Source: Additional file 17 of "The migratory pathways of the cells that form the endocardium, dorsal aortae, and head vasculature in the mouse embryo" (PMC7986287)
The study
The authors image fixed and live mouse embryos from about E7 to E10.5, using Tal1 and Flk1 reporter lines, to study where the cells that form the first blood vessels of the embryo come from.

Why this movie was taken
It is a live recording of one E7.5 embryo, homozygous for Tal1-cerulean and otherwise unperturbed, with selected cells tracked by hand using the 3D data. Cerulean is nuclear, so each bright spot is the nucleus of a Tal1-expressing cell; the dark red to orange to white scale shows fluorescence intensity. Single view, light sheet microscopy, one volume every 11 min for 9 h 43 min; some frames are repeated in the file. The stage was moved to keep the growing embryo in view. Green arrows mark cells chosen for tracking; green lines are their tracks and include tissue growth as well as the cells' own movement, so a line's start need not match a fixed place in the later embryo. A = anterior, P = posterior, DA = dorsal aortae. Scale bar 70 µm.

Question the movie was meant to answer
Where do the tracked Tal1-positive cells go over time, and how does the arrangement of Tal1-positive cells change?

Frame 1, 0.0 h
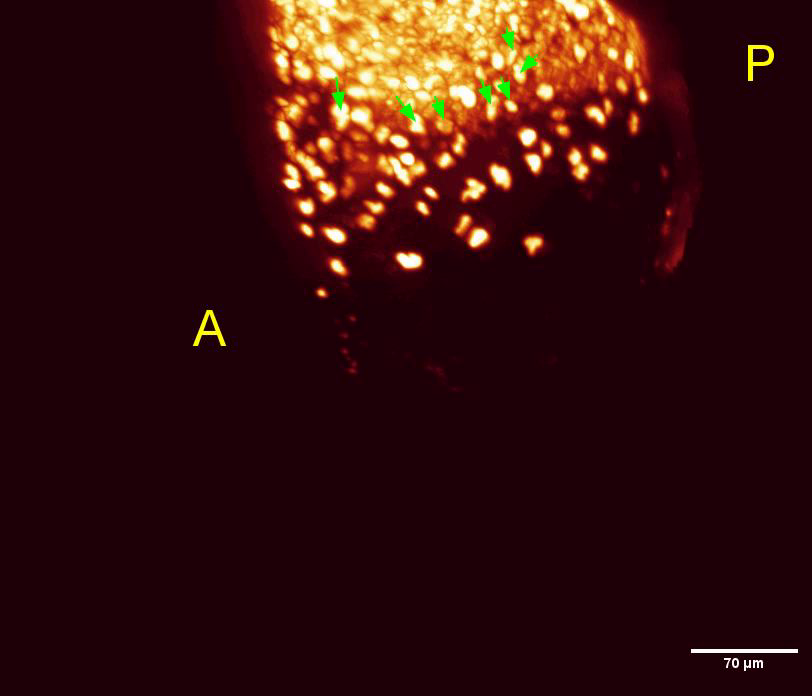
The mouse embryo at E7.5 is starting to build its first vessels by vasculogenesis, in which single mesodermal progenitors specify, spread and then join into tubes. From other work, mesoderm leaving the posterior primitive streak supplies both the yolk sac, where blood islands form, and the embryo proper, where angioblasts assemble the paired dorsal aortae and the endocardium. Tal1 is a bHLH transcription factor needed for blood formation and expressed in blood and endothelial progenitors, so nuclear cerulean reports cells that have entered this programme, without separating the two fates.

At the start, Tal1-positive cells crowd the proximal part of the embryo, probably the yolk sac and its blood-forming region, so densely that many nuclei merge. Distal to this, the cells thin into separate nuclei with wide gaps and no cords, as expected of angioblasts before they assemble. They reach furthest distally on the anterior side, while distal posterior tissue is almost empty. Some nuclei lie in pairs, which could be recent sisters or overlapping neighbours.

The seven marked cells sit at or just inside the edge of the dense domain. Tracking will test whether such border cells contribute to embryonic vessels or stay extraembryonic; a single frame cannot distinguish migration from Tal1 switching on in place.

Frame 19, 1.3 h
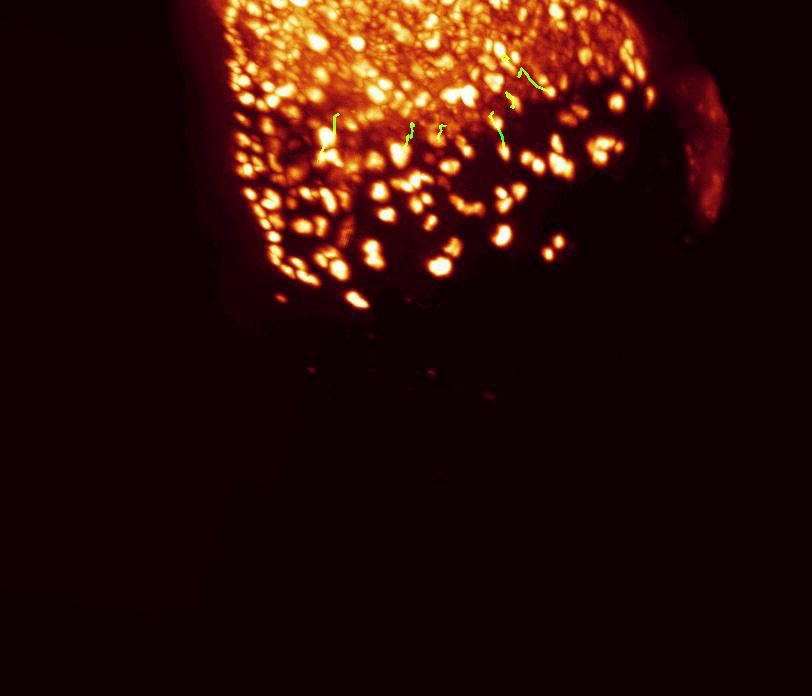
The Tal1-positive population is spreading as the embryo grows, with little sign yet of assembly into vessels. The anterior margin has advanced outward while scattered distal cells moved distally or toward the posterior, so the field has widened, which a shift of the whole embryo alone would not do. The marked border cells have mostly moved distally, but unequally: the most anterior one travelled furthest, slanting anteriorly, a posterior one veered posteriorly, and some barely moved. Differences between near neighbours suggest individual motility added to tissue growth, as expected of loosely attached mesenchymal progenitors. Much of this displacement came in the last step, so a brief tissue shift may contribute.

Nuclei along the anterior edge now form a closer curved row, while elsewhere gaps persist. The most posterior of the distalmost bright cells divides: its nucleus rounds up by 0.7 h, condenses into a compact bar at 0.9 h and is two small parallel bars at 1.1 h, which then separate. Scattered Tal1-positive cells are therefore proliferating as they spread. Distal posterior tissue remains almost empty.

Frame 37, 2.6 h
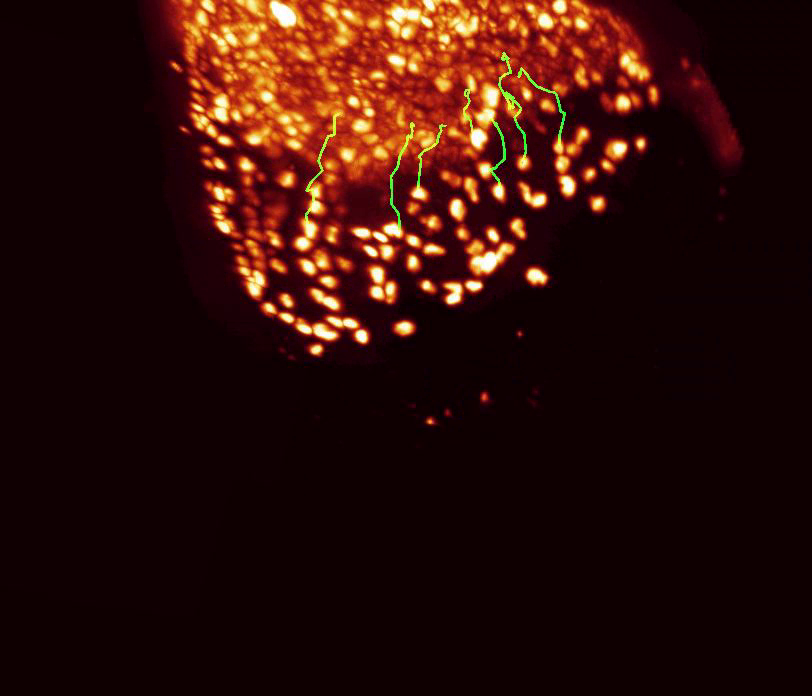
Tal1-positive cells are leaving the edge of the dense proximal domain and joining the scattered embryonic population. All the marked cells end more distal, and the central ones now lie among separate nuclei beyond a newly opened gap. An eighth track, of a cell without an arrow at the start, begins just inside the dense edge at about 1.5 h. The most posterior cell first veered posteriorly, then turned distally, so the paths have become more parallel. Several marked cells lurched together between 2.2 and 2.4 h, pointing to tissue growth or a whole-embryo shift; the widening gap and unequal path lengths suggest that local spreading or migration also contributes.

Anteriorly, the distal nuclei drew into an almost continuous curved file by 2.2 h, which later loosened slightly but persisted. This may be early angioblast alignment, but nuclei alone cannot show contacts or a lumen, and the curved embryo edge seen in projection could exaggerate it. Distal posterior tissue remains largely empty.

The two daughters of the distal posterior division drift about 15 µm apart by 2.0 h, then lie side by side again by 2.6 h, so sisters stay close while they travel.

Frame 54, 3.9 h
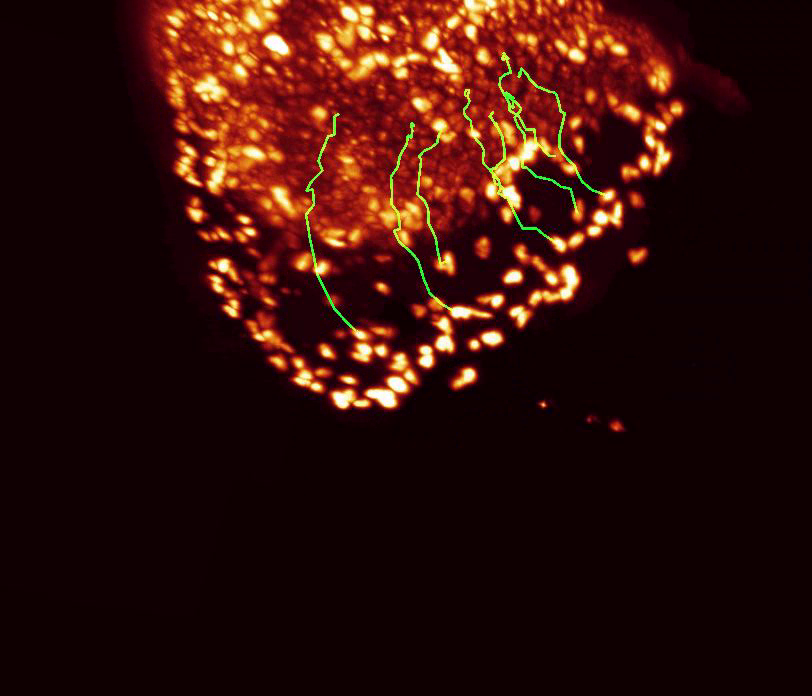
The scattered angioblasts are gathering into a band, the first clear step from single cells toward a vessel pattern. Nuclei that filled the embryonic side loosely have condensed into a curved belt, several nuclei wide distally and nearly single file posteriorly, with some elongated nuclei lined up end to end. Between this belt and the dense proximal domain, the Tal1-poor gap has widened even though the dense edge also advanced distally, so the two populations are separating.

Most marked cells went with the belt: the most anterior and its neighbour reached its inner side, and posterior ones joined its thinner arm. At least one stayed near the dense edge, so border cells do not all behave alike.

The shared distal-then-posterior turn was largest in the last step, suggesting growth or embryo rotation; turning edge-on could also exaggerate the belt. Gradual thinning of the gap beforehand, however, favours real convergence, probably through migration and adhesion. Lumens and vessel identity remain unseen.

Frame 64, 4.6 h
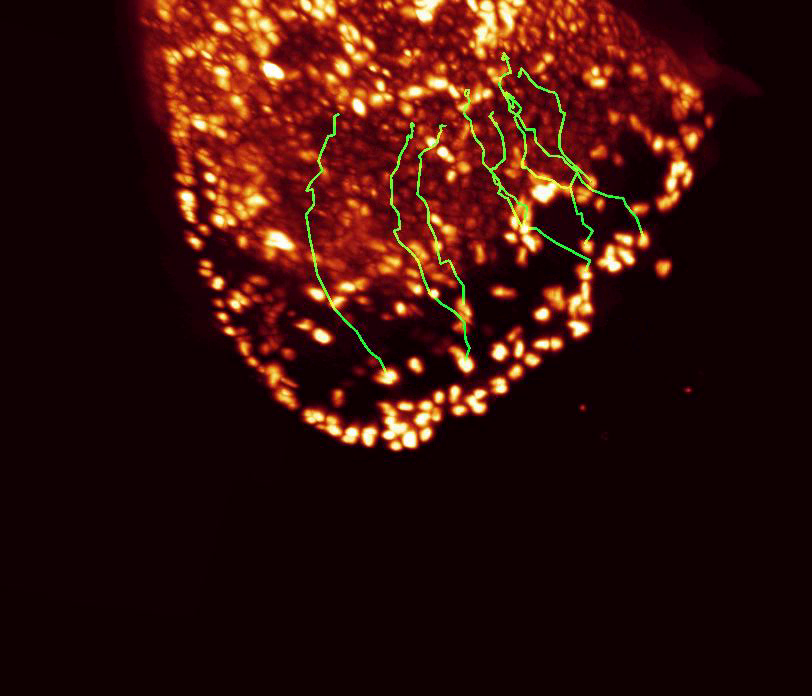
The angioblast belt is tightening into a more continuous cord. Along the distal and distal-posterior rim, loosely staggered nuclei have become a compact file one or two nuclei wide. An outlying pair of nuclei distal to the belt was absorbed as the belt moved out to meet it, though one posterior outlier remains apart.

Just inside the rim, a sparser second row, including the two most anterior marked cells, became distinct with a Tal1-poor strip between. These could be two sides of a forming vessel, separate strands or layers overlapping in projection; no lumen is visible. Radial chains of nuclei briefly spanned the gap behind one marked cell, and its lagging neighbour then advanced along that path, suggesting that cells still join the belt from the dense side, perhaps by following one another.

One marked cell divides. The cell that began most proximally, still near the dense edge, has a track that forks at 4.6 h into two tips about 14 µm apart, although crowding hides the mitotic figure itself. Tracked border cells thus multiply while they move.

The dense edge advanced about as far as the belt, with a marked last step, so tissue growth or embryo movement probably explains most of the net displacement. Some posterior marked cells reached the rim while others stayed near the dense edge.

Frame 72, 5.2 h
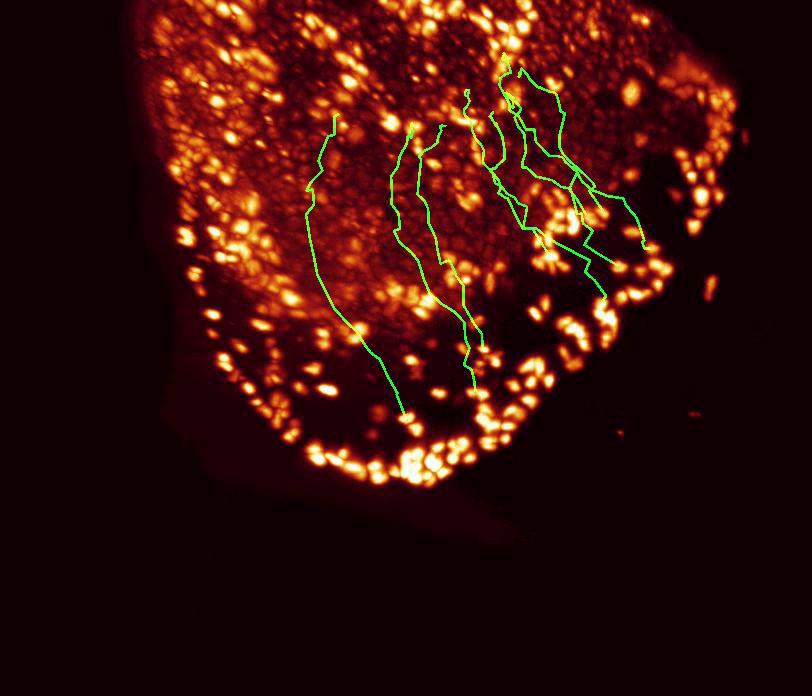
Inner-side angioblasts are now joining the distal cord, so it thickens by recruitment. The second marked cell from the anterior sits at the end of a short chain of nuclei that reaches the rim, where a Tal1-poor strip lay before. Its follower has kept advancing behind it. The most anterior marked cell and its neighbour have also closed on the rim, though a narrow strip remains there. Closure of the strip argues against my suggestion that these rows were two walls of one vessel, at least here, and favours separate cells or strands coalescing.

The distal-posterior file has changed from mostly single nuclei to clusters two or three wide, while the anterior arm has become gappier, perhaps stretched by growth. Marked posterior cells split again: one entered the rim, while others remain inside it or near the dense edge.

The dense edge and the belt jumped together in the last step, so tissue or embryo movement explains much of the net path. The posterior outlier remains unincorporated.

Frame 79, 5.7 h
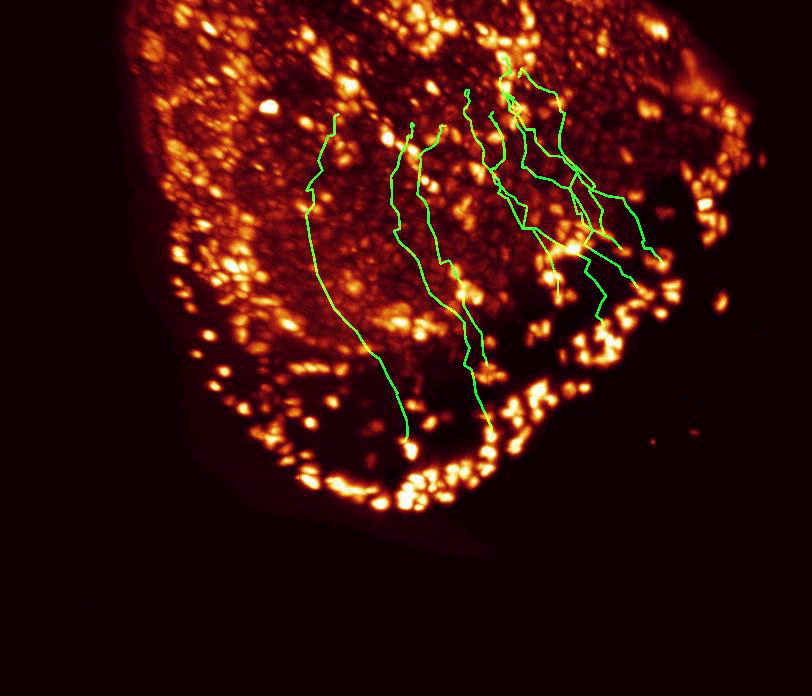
Proliferation again adds to recruitment: one bright nucleus in the anterior gap, condensed into a single bar at 5.2 h, is two parallel bars by 5.3 h that keep moving apart, a mitosis as clear as the one at 1.1 h. Its daughters remain among the loose cells between dense domain and rim.

The second marked cell from the anterior has been taken into the rim cord, as its chain of nuclei merges into the cord's inward-curving end. Its follower, by contrast, falls further behind, and the most anterior marked cell stays just inside the rim without closing the strip, so recruitment is uneven. In the anterior gap, separate nuclei draw into a short file parallel to the dense edge, perhaps another strand starting.

The distal-posterior cord has become clusters separated by gaps, suggesting that local cohesion competes with stretching; one cluster looks cup-shaped, but this does not establish a lumen. Posterior marked cells drift distally, one with its cluster near the dense edge. Dense edge and rim advance by similar amounts, so growth or embryo movement still dominates net displacement.

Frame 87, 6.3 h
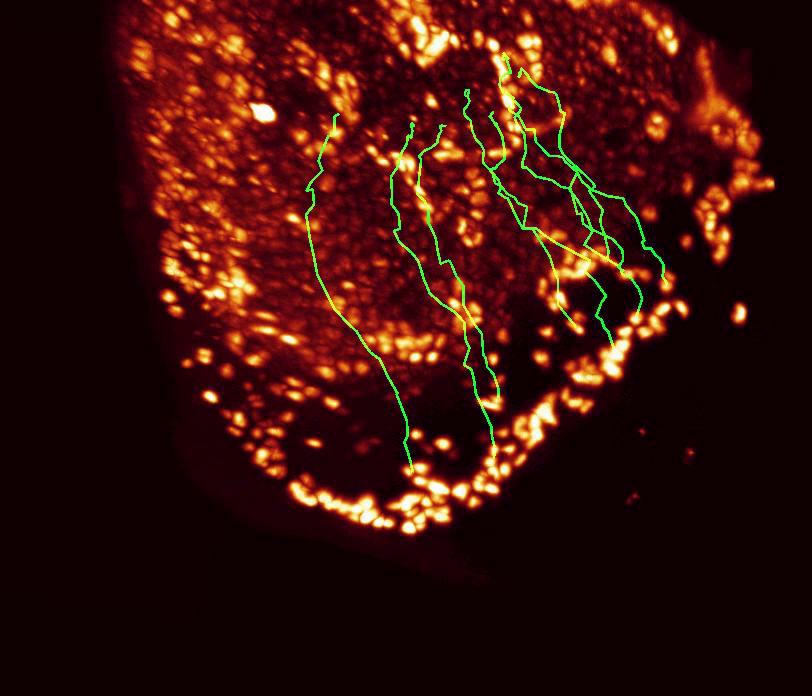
The distal cord is becoming more continuous as angioblasts fill its remaining breaks. The most anterior marked cell has now been recruited. Its nucleus first appears as the inner end of a short chain of two, by division or by a neighbour coming alongside, and the chain then merges with the cord. The adjacent distal cluster spreads out and meets the anterior file, while the distal-posterior clusters draw closer into a nearly unbroken strand, so the gaps I attributed to stretching were largely temporary. A ring of nuclei forms briefly in the distal cluster but opens again, so it is not evidence of a lumen.

The follower has regained ground, outpacing both the dense edge and its partner in the cord. One posterior marked cell leads a short chain away from its cluster at the dense edge, supporting active movement beyond tissue growth. Others stay behind.

The short file in the anterior gap has broken up, so it was probably not a new strand. The posterior outlier remains separate.

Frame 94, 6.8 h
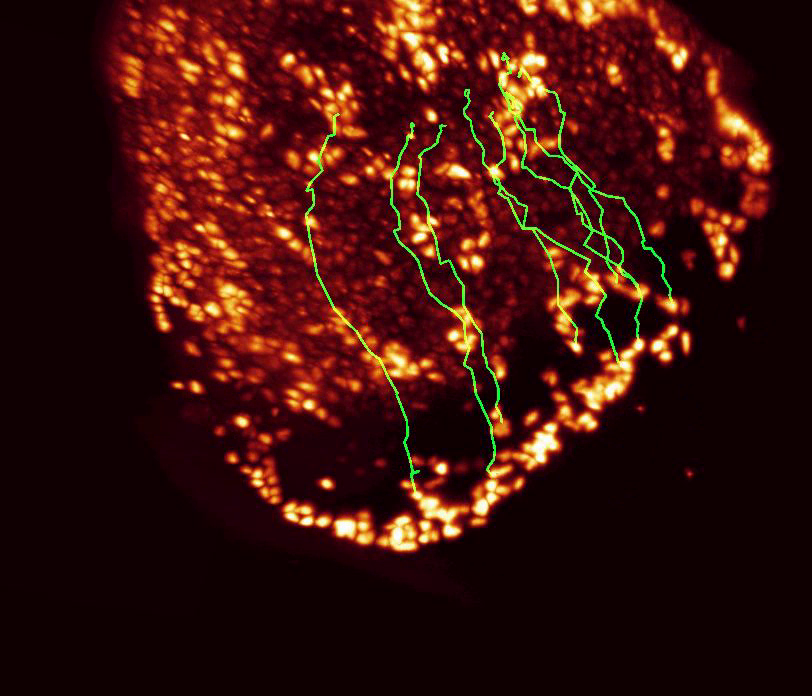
Angioblasts are still crossing the Tal1-poor gap to reach the distal cord, now mainly toward its distal-posterior arm. The follower has almost caught up: by 6.7 h a short row of nuclei links it to the cord, and although this row loosens by 6.8 h, the cell stays just inside the rim. Nearby, two rounded nuclei stretch into a radial file pointing at the cord at 6.7 h, then shorten again. Such transient elongation suggests cells migrating or being pulled through a narrow space, though cell bodies and protrusions are unlabelled.

The two anterior recruits keep moving with the cord, consistent with stable attachment. Posteriorly, one marked cell still leads its chain, and another now lies at the rim, where a small gap separates the main cord from the cluster behind it. The most posterior marked cell, which touched the rim at 4.6 h, has since parted from it: it now lies in a separate row of nuclei, with a Tal1-poor space about 20 µm wide between it and the cord. Contact with the rim does not always end in incorporation.

The posterior outlier dims sharply at 6.8 h without having joined; it may have left the imaged depth, lost reporter or died. Dense edge and cord again advance similarly, so shared growth or embryo movement accounts for much of the displacement.

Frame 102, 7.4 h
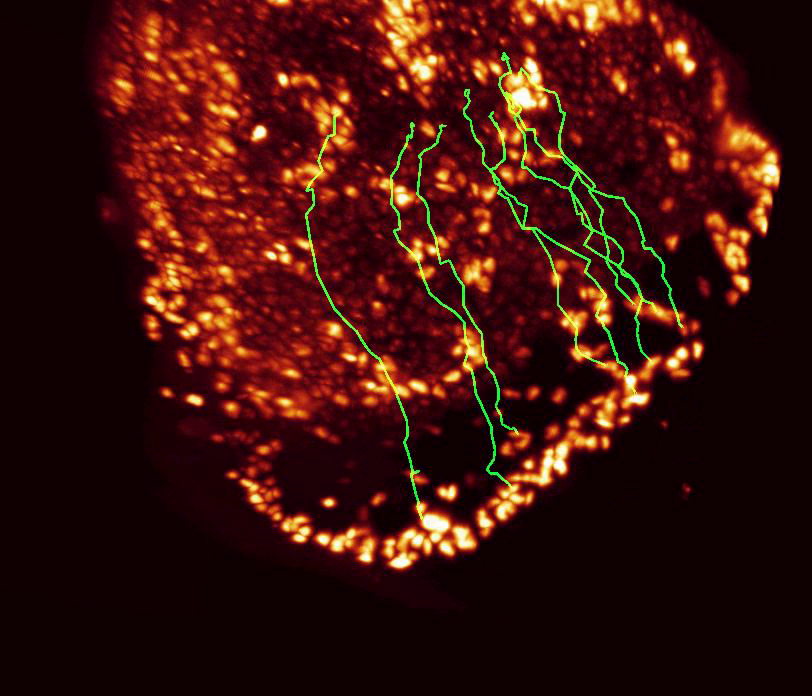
Posterior angioblasts are now bridging the Tal1-poor gap, which ties the dense domain more directly to the cord. The marked cell leading its chain keeps its place at the tip, then turns posteriorly from about 7.2 h and comes up against the distal-posterior cord, leaving an arc of nuclei behind it. As the cord itself advances only modestly, this turn supports active, possibly guided migration, though growth could bend the path. A second row of elongated nuclei, beside the most posterior marked cell, now reaches almost to the cluster at the end of the cord.

Further anterior, the second recruit and its follower both shift posteriorly, while the most anterior recruit moves distally with its cord segment. This divergence suggests the cord is being stretched along its length or that cells slide within it. The follower still has not merged.

The posterior outlier brightened again at 7.0 h, then narrowed to a sliver at the edge of the imaged volume and was gone by 7.4 h, so it most likely moved out of the volume rather than dying or losing reporter. No lumen is visible.

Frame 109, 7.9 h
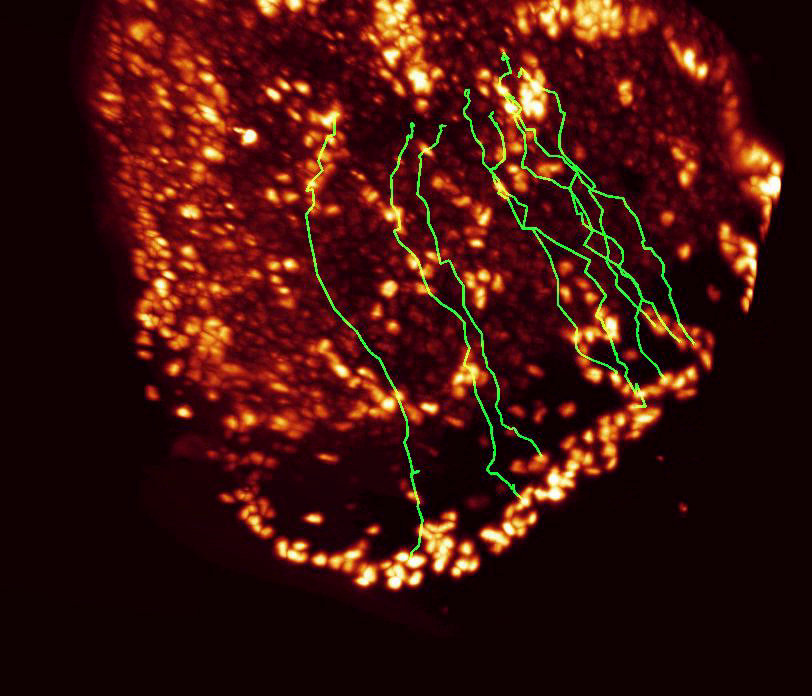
Recruited angioblasts are rearranging inside the cord rather than staying fixed in it. The most anterior marked cell moves from the cord's inner side to deep among its nuclei, veering slightly anteriorly, while the bright clump beside it opens into a short, inward-pointing column. A small gap separates this cluster from the next cord segment, so cohesion is still changeable. My earlier reading of its stable attachment holds for membership of the cord, not for position within it.

The follower slides posteriorly and distally, travelling further than its partner in the cord, and now lies almost against the inner face. Posteriorly, the row of elongated nuclei curves into the cord's end cluster, forming a hook around a Tal1-poor space. This strengthens the bridge to the dense side, perhaps as an early vascular loop, but no lumen is shown.

At the dense edge, nuclei sharpen into an oblique file as their arc toward the neighbouring cluster loosens. Cord and dense edge still share a modest distal shift, attributable to growth or embryo movement.

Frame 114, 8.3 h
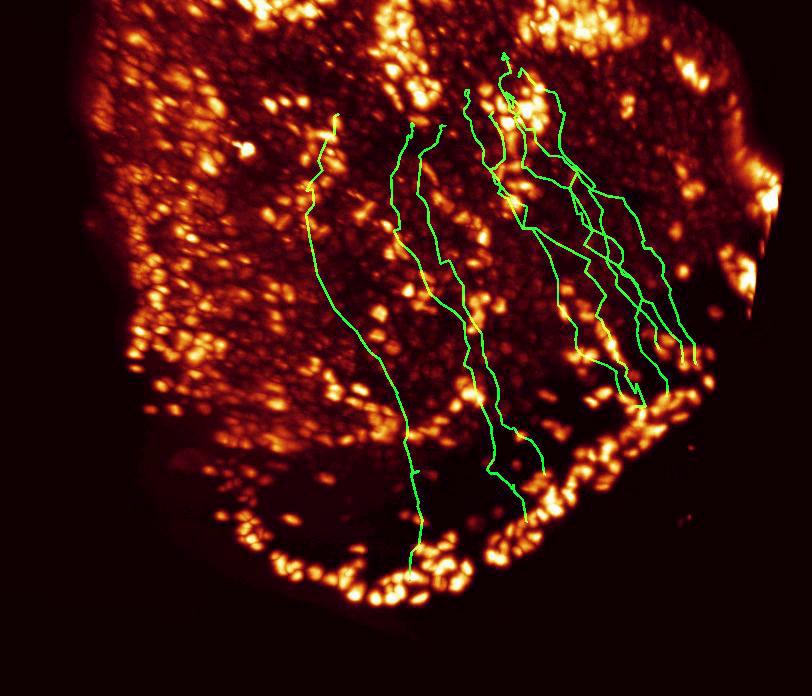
Angioblasts are consolidating the cord while the links between it and the dense domain keep being remodelled. The follower and the nuclei beside it now press into the cord's inner face, closing most of the remaining strip, so it is effectively recruited, though contact alone does not prove stable adhesion. All the marked tips, the cord and the dense edge advance distally by similar amounts, which points mainly to growth or embryo movement rather than renewed migration.

Posteriorly, the cluster behind the leading marked cells narrows into a file pointing at the cord, consistent with cells streaming along a shared path. The nearby hook thins to a few spaced nuclei but still curves around its Tal1-poor space, so the loop I suggested remains possible, though incomplete. At the dense edge, the oblique file loosens while the arc to the neighbouring cluster re-forms, another sign of changeable contacts.

The distal cluster's inward column shortens into a rounder group, but the gap to the next cord segment persists, so the cord is still not fully continuous.

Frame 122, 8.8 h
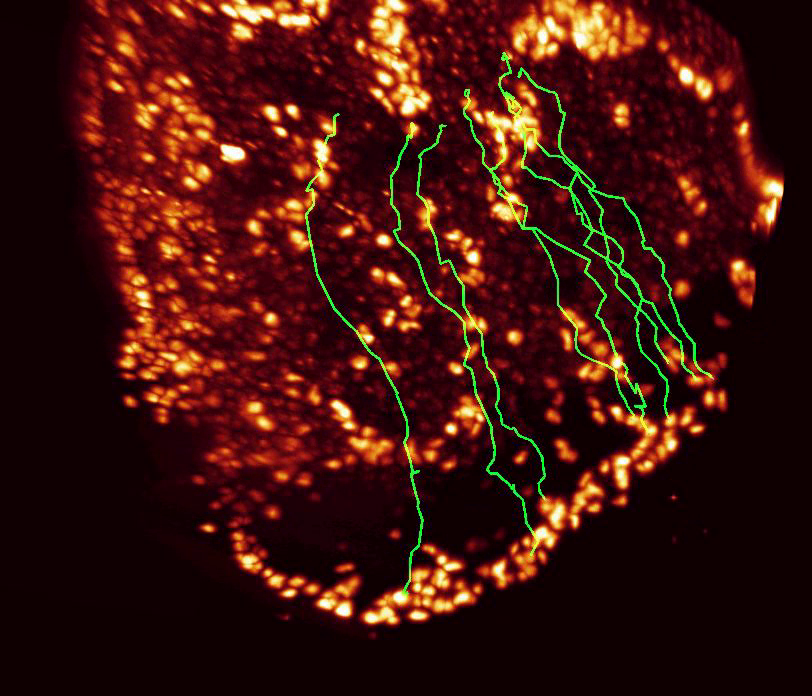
The angioblast cord is still redistributing its cells rather than lengthening into a finished vessel. The distal cluster spreads posteriorly along the rim and nearly closes the gap to the next segment, but by 8.8 h a narrow break has opened on its other side, where it had been continuous with the anterior file. The break has in effect changed sides, consistent with cells sliding along the cord, or with shared tension parting weak contacts. The most anterior marked cell stays in the cluster's anterior part.

The second recruit crosses from the cord's inner face to its outer side by 8.5–8.6 h, then stays among its nuclei, while its follower keeps touching the inner face. Recruits can therefore change depth within the cord, although projection could exaggerate this.

Posteriorly, the streaming file shortens into a looser group, and the two most posterior marked cells separate as one veers toward the cord's end. The cord there also loosens into more separate nuclei. The dense edge and cord again advance together, so growth or embryo movement still explains most net displacement.

